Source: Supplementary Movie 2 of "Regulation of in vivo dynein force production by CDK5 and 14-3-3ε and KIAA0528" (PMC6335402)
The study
The authors use COS-1 cells, which lack the microtubule protein Tau, to test whether the kinase CDK5 and associated proteins act on dynein-driven transport of lipid droplets, lysosomes and mitochondria. They combine siRNA knockdown, laser-trap force measurements and particle tracking.

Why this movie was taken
It is sample data for lysosome particle tracking in cells treated with siRNA against CDK5; Supplementary Movie 1 is the matching control. According to the methods, living cells were incubated with LysoTracker Red DND-99, which labels lysosomes, shown here as bright spots in greyscale. Imaging was semi-TIRF with 568 nm excitation at 10 frames per second and 60 nm per pixel, so the single-panel field would be about 15 by 13 µm and the 400 frames about 40 s, if none were dropped or rescaled. No clock or scale bar is printed. The paper does not say where the nucleus or cell edge lies in this view.

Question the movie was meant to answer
How do lysosomes move, pause, change direction and change shape when CDK5 is depleted?

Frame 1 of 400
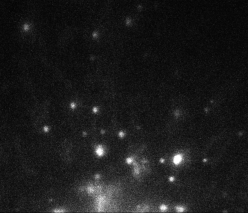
These lysosomes are acidic digestive compartments held in a COS-1 cell's cytoplasm and hauled along microtubules by opposing motors. Their V-ATPase pumps protons inward, and LysoTracker, a weak base, becomes protonated and trapped there, so each spot reports an acidic organelle (late endosomes can also take up the dye). In cells like this, dynein generally pulls lysosomes toward microtubule minus ends near the centrosome while kinesins pull outward; motor competition, tethering and track crossings produce runs, pauses and reversals. In other work, CDK5 phosphorylates Ndel1, a partner of Lis1, and both proteins help dynein hold loads. The experiment asks how the organelles move once CDK5 is depleted, in a cell with no Tau on its tracks.

At the start, the lysosomes are unevenly spread: well-separated ones occupy the sparse region, while others crowd toward a hazy zone that is probably thicker, perinuclear cytoplasm with lysosomes lying above the focal plane. Most are compact, near-round spots close to the resolution limit. Two much brighter ones could be large lysosomes, tight clusters or strongly loaded organelles, while fainter ones may be deeper or less acidic. Acidification evidently persists, but a still cannot show motor activity, and any knockdown effect needs comparison with the control.

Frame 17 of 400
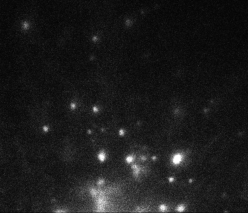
Motor-driven transport is clearly running in this CDK5-depleted cell, but only in some lysosomes at a time. One small lysosome barely shifts for about half a second, then runs almost straight for about 1.3 µm at just over 1 µm/s, a speed typical of microtubule motors and too directed for diffusion. A second, beside the brightest lysosome, waits longer before leaving it and moving about 0.5 µm toward the hazy cluster. These delayed starts probably mark motors engaging a track or overcoming a tether or opposing motors.

The other large, bright lysosome creeps about 0.4 µm toward the crowded zone, perhaps slowed by its size, cytoplasmic drag or opposing motors. Several neighbours stay nearly still, so whole-cell or stage drift cannot explain the runs. If the crowded zone is perinuclear, the movements toward it would fit residual dynein activity, but track polarity is unknown and kinesin remains possible.

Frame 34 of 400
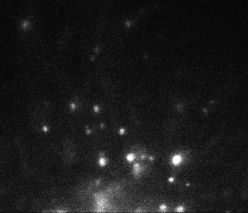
Lysosomes here are switching between pauses and runs individually, and they move in both directions. One in the sparse region creeps for about a second, then accelerates toward the crowded zone, reaching roughly 0.8 µm/s and covering about 0.7 µm in all. A motor team probably engaged or was freed from a tether. It dims as it speeds up, more likely because it leaves the focal plane, with some motion blur, than because it loses acidity.

Meanwhile, the small lysosome that made the long run in the first interval finishes it, moving about 0.3 µm more in half a second and then staying put for the last second. Its motors probably detached or it met a tether. The large lysosome nearest the hazy zone also slows after about 0.3 µm. A faint blob now trails it: either a neighbour left behind or a stretched extension, which a still cannot separate.

Late in the interval, a dim lysosome holds still and then shifts about 0.25 µm away from the crowded zone. Opposing motors or differently oriented tracks could explain this, so dynein's share remains unresolved.

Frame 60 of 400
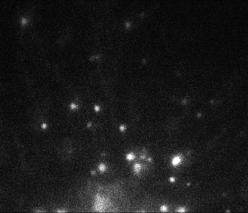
A small, faint lysosome runs outward at close to 1.5 µm/s, among the fastest movements so far, so strong outward drive persists in this CDK5-depleted cell. It emerges beside a brighter neighbour, covers about 1.1 µm almost straight in 0.7 s, and ends overlapping a bright lysosome farther from the haze. Kinesin is the likely driver if the haze is perinuclear, because in other COS-1 cells microtubules radiate outward with plus ends mostly toward the periphery (PMC4976208). Contact between the two organelles or simple overlap would look the same.

Other lysosomes go both ways. The large one next to the haze waits about 1.5 s, then moves roughly 0.3 µm inward and dims, probably as it leaves focus. Its faint companion stays behind, which favours a separate neighbour over a stretched extension, although a detached fragment is possible.

A small one coming out of the haze moves outward about 0.5 µm in its first second, then largely stalls. Another shifts 0.4 µm outward just as the large one heads in. Flow or stage drift would carry neighbours together, so each lysosome's own motors and tracks probably set its course.

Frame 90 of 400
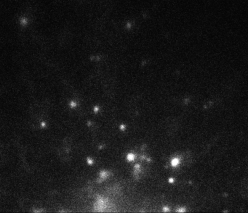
Lysosomes in this CDK5-depleted cell are advancing in bouts and pausing between them. The small one beside the large lysosome near the haze, probably the one that stalled earlier, creeps for about a second, then moves away from the haze at roughly 0.5 µm/s and slows again after about 0.7 µm. It brightens as it goes, probably by entering the focal plane. A motor team may be re-engaging after its earlier pause.

The large lysosome continues about 0.4 µm the opposite way, becoming dimmer and more diffuse. A faint neighbour nears it from the haze and overlaps it by the end; contact, fusion and mere overlap look alike here. The dim lysosome behind it steps outward twice with a one-second pause, strengthening the case that it is independent.

A lysosome below the central cluster stretches toward the haze, through deformation or a separating neighbour. A dim peripheral one glides 0.6 µm outward, then stops. Outward travel now stands out, but so few tracks cannot show weakened dynein without the control.

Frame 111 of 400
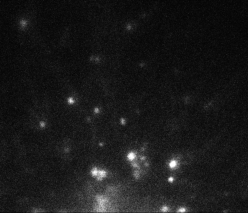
A lysosome in this CDK5-depleted cell apparently reverses, so the same organelle can probably be driven both ways. The small one that probably ran outward last interval waits about 0.7 s, then moves back toward the large lysosome by the haze at about 0.7 µm/s, slowing as it meets it. A switch in the winning motors, probably from kinesin to dynein, would explain this, though transfer to another microtubule would too. The large lysosome hardly moves, so the small one supplies most of the approach.

They end side by side with the faint neighbour just below. Separate peaks remain, which argues against completed fusion but leaves tethering or simple overlap possible.

Meanwhile, two peripheral lysosomes are nearly stationary for over a second before moving outward about 0.25–0.35 µm; the faster reaches roughly 0.6 µm/s. The brightest only creeps about 0.2 µm toward the central cluster. Below that cluster, the stretched lysosome now resolves into spots, favouring separating neighbours over deformation.

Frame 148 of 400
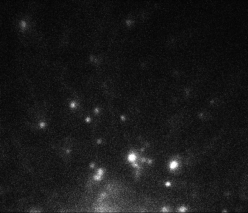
The lysosomes clustered beside the haze stay close while rearranging, then partly come apart. Their peaks line up into a tilted rod within about 1.2 s and then a triangle; late on, a small one emerges and sits about 0.6 µm outward from the remaining pair. This weakens complete fusion as an explanation: these were probably separate organelles held by brief contact, crowding or shared tracks, with motors tugging them differently, although fission of a joined organelle is possible.

Farther out, a faint lysosome leaves the bright one that an earlier fast runner had joined. It emerges about 1 s into the interval, moves outward at over 1 µm/s for some 0.7 µm, pauses for more than a second, then creeps on. It could be that runner, held there for several seconds and released, but the overlap hid its identity.

Two dim peripheral spots separate and end about 1 µm apart, the inner one doing most of the moving. A lysosome far from the haze holds still, then jumps about 0.25 µm outward in the last 0.6 s. The small one below the brightest lysosome drifts away at only about 0.13 µm/s, suggesting strong drag or opposing motors.

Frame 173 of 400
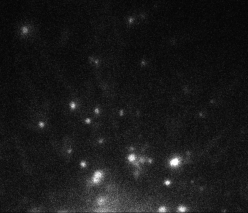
A faint lysosome travels sideways across the cell while most of its neighbours creep, so tracks here are not all radial. The one that recently left a bright peripheral lysosome turns and moves about 1.2 µm in 2 s, at roughly 0.6 µm/s, until it reaches a dim peripheral pair. A crossing microtubule is the likely track, since the direction changed sharply but the motion stayed directed.

Most others make short, slow advances that suggest motors working against opposing motors, tethers or drag. The small one that emerged beside the haze moves outward in two bouts, the second near 0.4 µm/s, for 0.55 µm in all. The remaining pair drifts about 0.2 µm toward the haze with its two peaks still together.

A lysosome above the central cluster pauses for 0.8 s, then creeps outward about 0.35 µm. The farthest peripheral one creeps about 0.3 µm inward. The brightest lysosome shifts about 0.2 µm outward while its long axis tilts, by turning, deforming or overlapping a neighbour.

In the last 0.4 s, a faint spot appears above the large central lysosome as one below it fades. Fast transport or focus changes could explain this, so I cannot call it fission.

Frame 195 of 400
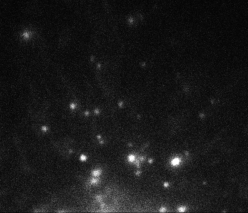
Opposite-moving lysosomes now share one small region, so whatever dynein and kinesin activity remains is assigned organelle by organelle. Left of centre, a small lysosome waits about 0.7 s, runs outward at roughly 0.5 µm/s and halts beside a stationary neighbour. A fainter one just below it comes into view and moves inward about 0.55 µm, initially near 0.6 µm/s, before slowing beside another lysosome. Crowding, tethering or track crossings could cause such stops.

Nearby, a third slips inward about 0.1 µm, then travels outward about 0.6 µm, a probable switch in the winning motors. A peripheral one stays nearly still until a 0.25 µm inward step in the last 0.4 s.

The lysosome that left the cluster beside the haze slows from about 0.3 to 0.1 µm/s, perhaps as opposing load builds. The remaining pair separates slightly, favouring distinct organelles. Below the central cluster, the faded spot returns in place, favouring a focus change over fission.

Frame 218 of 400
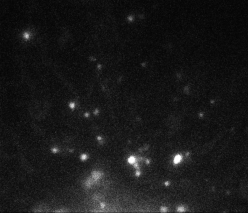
Sustained transport still runs both ways in this CDK5-depleted cell, and several lysosomes make long runs at once. The one at the left edge of the group, which had just stepped inward, travels about 1.4 µm toward the haze. It accelerates to roughly 0.9 µm/s in the first second, then slows to 0.3 µm/s as it nears a faint neighbour. Crowding, opposing motors or motor loss could brake it.

On the other flank, two faint lysosomes also move inward. One covers about 0.9 µm in 1.3 s. The other comes into view near the field's margin and covers about 1 µm in its first 0.8 s. Dynein is the plausible driver of all three if the haze is perinuclear, so inward transport at microtubule-motor speeds is not abolished.

Meanwhile, a lysosome above the central cluster moves outward about 1 µm at 0.5 µm/s, then jumps another 0.5 µm in 0.4 s while fading, consistent with fast kinesin transport out of focus.

The pair beside the haze becomes diffuse, the lower member first. Nearby lysosomes stay sharp, so these two probably move out of the focal plane. Their former companion has stalled, extending its earlier slowdown.

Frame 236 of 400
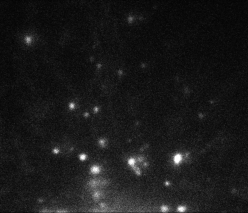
A lysosome above the central group runs outward and then reverses, so again one organelle in this CDK5-depleted cell is driven both ways, over a longer distance than the small one beside the haze managed earlier. It is the one that faded during its fast jump: it covers about 1 µm in 0.9 s, peaking near 1.3 µm/s, slows, then returns about 0.7 µm at roughly 0.7 µm/s along a slightly different line. A switch in the winning motors, or transfer to another microtubule, would fit.

Farther out, a faint lysosome separates from the dim peripheral pair that a sideways traveller had joined. It creeps outward about 0.5 µm, pauses for about half a second, then starts moving again. It may be that traveller, but overlap leaves its identity uncertain.

The pair beside the haze separates. After 0.6 s of standing still, the upper lysosome moves about 0.3 µm outward and becomes bright and compact while its partner stays diffuse. It probably rises into focus, suggesting that the two are separate organelles at different depths. The recent long inward runner has stalled near its faint neighbour.

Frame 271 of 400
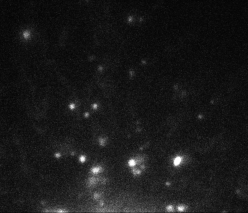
A faint lysosome makes the longest run yet in this CDK5-depleted cell: the one that had just left the dim peripheral pair covers about 2.6 µm outward in 2.6 s, peaking near 1.4 µm/s, and slows only at the edge of the view. On the left side, another faint one sits still for much of the interval, then runs about 1.2 µm outward at about 1 µm/s. Such long, smooth outward runs suggest strong kinesin drive, if the haze is perinuclear, with little opposing load.

The lysosome above the central group that had just reversed now reverses a second time. It continues inward about 1.1 µm at 0.6–0.8 µm/s, brightens, and pauses for about half a second. It then runs outward 0.6 µm at roughly 1 µm/s before slowing. Its outward path lies up to about 0.4 µm to the side of its inward one, which favours transfer to another microtubule; motor switching or a shifting track could also contribute.

The stalled long inward runner waits over a second, steps 0.25 µm inward in half a second and stops again, suggesting brief motor engagement or escape from a tether. Near the haze, one lysosome of a bright pair creeps steadily toward the other at only 0.1 µm/s.

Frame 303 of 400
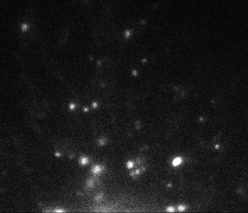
A faint lysosome at the left resumes its outward run, so a pause of about a second did not end its drive. It holds still for the first 1.2 s, then covers about 1.9 µm in 1.6 s, near 1.2 µm/s, and stops close to the edge of the view. A motor team probably re-engaged, most likely kinesin if the haze is perinuclear.

At nearly the same time, the brighter of two outer lysosomes above the central group, still for about 1.6 s, runs 0.9 µm inward at roughly 0.5 µm/s, leaving its dim companion almost in place. Dynein would fit if these tracks point toward the cell centre. Opposite runs starting together argue against any whole-cell shift. The far peripheral lysosome continues outward about 0.4 µm in the first 1.6 s, then slows to a creep.

Beside the haze, the two bright neighbours both dim and broaden slightly while the brightest lysosome holds its signal, so a local depth change is more likely than a whole-field focus shift. To the right, another lysosome appears mid-interval and drifts slowly inward while brightening, probably entering focus. The bright pair near the haze stops converging with its gap intact, so no fusion is visible.

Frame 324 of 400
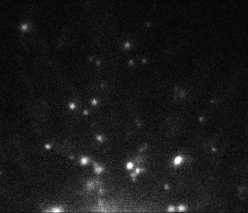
Two lysosomes above the central group now travel toward each other, more evidence that motors set direction for each organelle separately. The recent inward runner continues about 0.7 µm, slowing from roughly 0.4 to 0.2 µm/s. Below it, another shifts only slightly for a second, jumps outward about 0.4 µm in 0.4 s, then stops, as if a tether gave way or a motor team briefly engaged. By contrast, the lysosome at the left edge of the group glides outward 0.75 µm at a steady 0.35 µm/s or so, without visible pauses, suggesting continuous motor drive against appreciable drag or opposing motors.

Beside the haze, the lower lysosome of the bright pair dims and, in the last 0.7 s, shows a short arm toward its neighbour. Motors may be pulling out a membrane tubule, but a small lysosome emerging from overlap would look the same. A diffuse lysosome above the pair sharpens while creeping outward, probably entering focus.

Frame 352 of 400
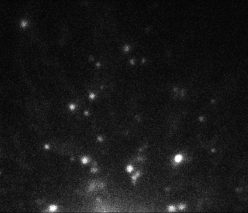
Both recent gliders have lost most of their drive, and no long run is visible, so this is mainly an interval of pausing and creeping in the CDK5-depleted cell. The inward runner above the central group covers only about 0.2 µm in 2.8 s, and the lysosome at the group's left edge nearly stops. Motor detachment, tethering or balanced opposing motors could stall them; neither shows a rebound.

Left of centre, one lysosome creeps outward at about 0.12 µm/s, pauses for about 0.4 s, then steps 0.15 µm in the last 0.5 s, as if motors were working against a load that suddenly eased.

Beside the haze, the dimming lower lysosome holds still for about 1.9 s, then shifts 0.25 µm toward its large neighbour. The arm stays behind as a faint separate spot, which favours an overlapping small lysosome over a pulled tubule. Below the large central lysosome, the branched chain compacts into a short rod as its side spot is lost, probably through rearrangement or defocus; fusion cannot be distinguished.

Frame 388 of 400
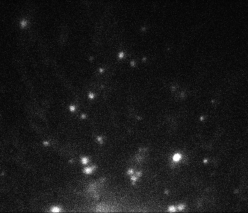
Lysosomes in this CDK5-depleted cell still start and stop in short bursts, and several now move inward. A small one beside the brightest lysosome waits about 0.6 s, steps 0.4 µm toward the hazy zone in the next 0.6 s, then slows to a creep after about 0.8 µm in all. Motor engagement or tether release could start this, and renewed tethering or opposing motors could brake it. It sharpens and brightens, probably by entering focus. The recent inward runner above the central group also resumes for about 0.4 µm, then stalls, so its earlier stop was a pause rather than permanent motor loss.

Beside the haze, the dim lower lysosome shifts about 0.35 µm beneath its large neighbour and brightens. Its small companion separates, then overlaps it again, supporting two organelles. Below the large central lysosome, the rod resolves back into spots, which argues against the fusion left open earlier. The large one dims, more likely from a depth change than acid loss.

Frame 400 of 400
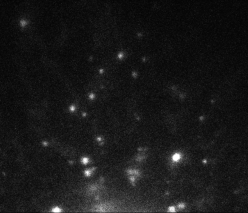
In the last 1.2 s, inward transport still starts up in this CDK5-depleted cell, so the earlier stalls do not mark a general loss of drive. A small lysosome above the central group creeps only about 0.1 µm in 0.4 s, accelerates to nearly 1 µm/s, then slows after about 0.7 µm in all. It dims and brightens again on the way, probably through depth changes. A fainter, more peripheral one moves about 0.4 µm inward more evenly, while nearby lysosomes barely move, which argues against cell drift. Dynein is the likely driver if the haze is perinuclear.

Beside the haze, the lower lysosome shifts about 0.15 µm inward, leaving its companion as a clearer arm, more likely an overlapping organelle than a tubule. Below the large central lysosome, the three spots blur together, but their diffuse outlines suggest defocus rather than fusion.

Over the whole movie, bursts and reversals show both directions remain possible; whether CDK5 loss weakens either needs the control tracks.

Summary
Lysosomes are acidic organelles that trap LysoTracker and are carried along microtubules by dynein and kinesins, while tethers and crowding hold them back. In this CDK5-depleted cell, over about 40 s, they moved individually in bursts. By 1.6 s one small lysosome had run 1.3 µm at about 1 µm/s while its neighbours stayed still. Around 3–9 s, nearby lysosomes moved in opposite directions, including a faint one at about 1.5 µm/s, and by 11 s one had reversed. Between 12 and 20 s, a cluster beside the haze rearranged and partly separated, while a faint lysosome moved sideways to join a peripheral pair. At about 20–22 s several ran toward the haze while another went outward. From about 22 to 27 s, that outward one reversed twice, and a faint lysosome ran 2.6 µm outward; another ran 1.9 µm outward by 30 s. Pausing and creeping dominated around 32–35 s, but inward steps resumed by 39 s and a run near 1 µm/s followed by 39.9 s. The brightest lysosome ended close to where it began. Motor competition, track switching and tethering probably produced this pattern, though no motors or microtubules are labelled.

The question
This movie answers it partly. With CDK5 depleted, lysosomes pause, then start abruptly, run up to about 2.6 µm at roughly 0.3–1.5 µm/s, and stall (frames 1–17, 34–60, 195–218, 236–303). They move both ways, and frames 90–111 and 218–271 show the best reversals. Most long runs lie along lines converging beneath the haze. COS-1 microtubules elsewhere radiate with plus ends mostly outward (PMC4976208), so inward runs plausibly reflect remaining dynein activity and outward runs kinesin. Shape changes are poorly answered: elongations and arms often resolved into neighbours or could be defocus (frames 90–111, 324–400), so true deformation is unproven. In the matching control movie, tracked spots spend about twice as large a share of time above 0.3 µm/s. That is one crowded field against another, so it cannot show that CDK5 loss alters transport without many cells and confirmed knockdown.

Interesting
The longest, smoothest outward runs belong to faint lysosomes (frames 236–303), while the brightest shifts only a few tenths of a micrometre and its long axis tilts. Small organelles may feel less drag or fewer tethers, though faintness could also mean depth. I am confident of the runs, not the cause; measuring organelle size in 3D alongside speed, with ER contacts labelled, would test it.

The lysosome that reversed twice takes outward and inward paths differing by up to 0.4 µm (frames 236–271), while another, late in the movie, moves inward along the extension of the first runner's line (frames 352–388). Tracks may therefore be both switched and reused. I am moderately confident in the paths but less sure of the mechanism; dual-colour imaging with labelled microtubules would test it.

Lysosomes repeatedly merge into one signal and separate again, in both clusters (frames 111–148, 352–400) and when a fast runner joins a bright peripheral lysosome that a faint one later leaves (frames 34–60, 111–148). This could reflect tethering or brief content exchange, but overlap and defocus make either tentative. Loading two lysosome populations with different dextrans and imaging in 3D would show whether contents mix.

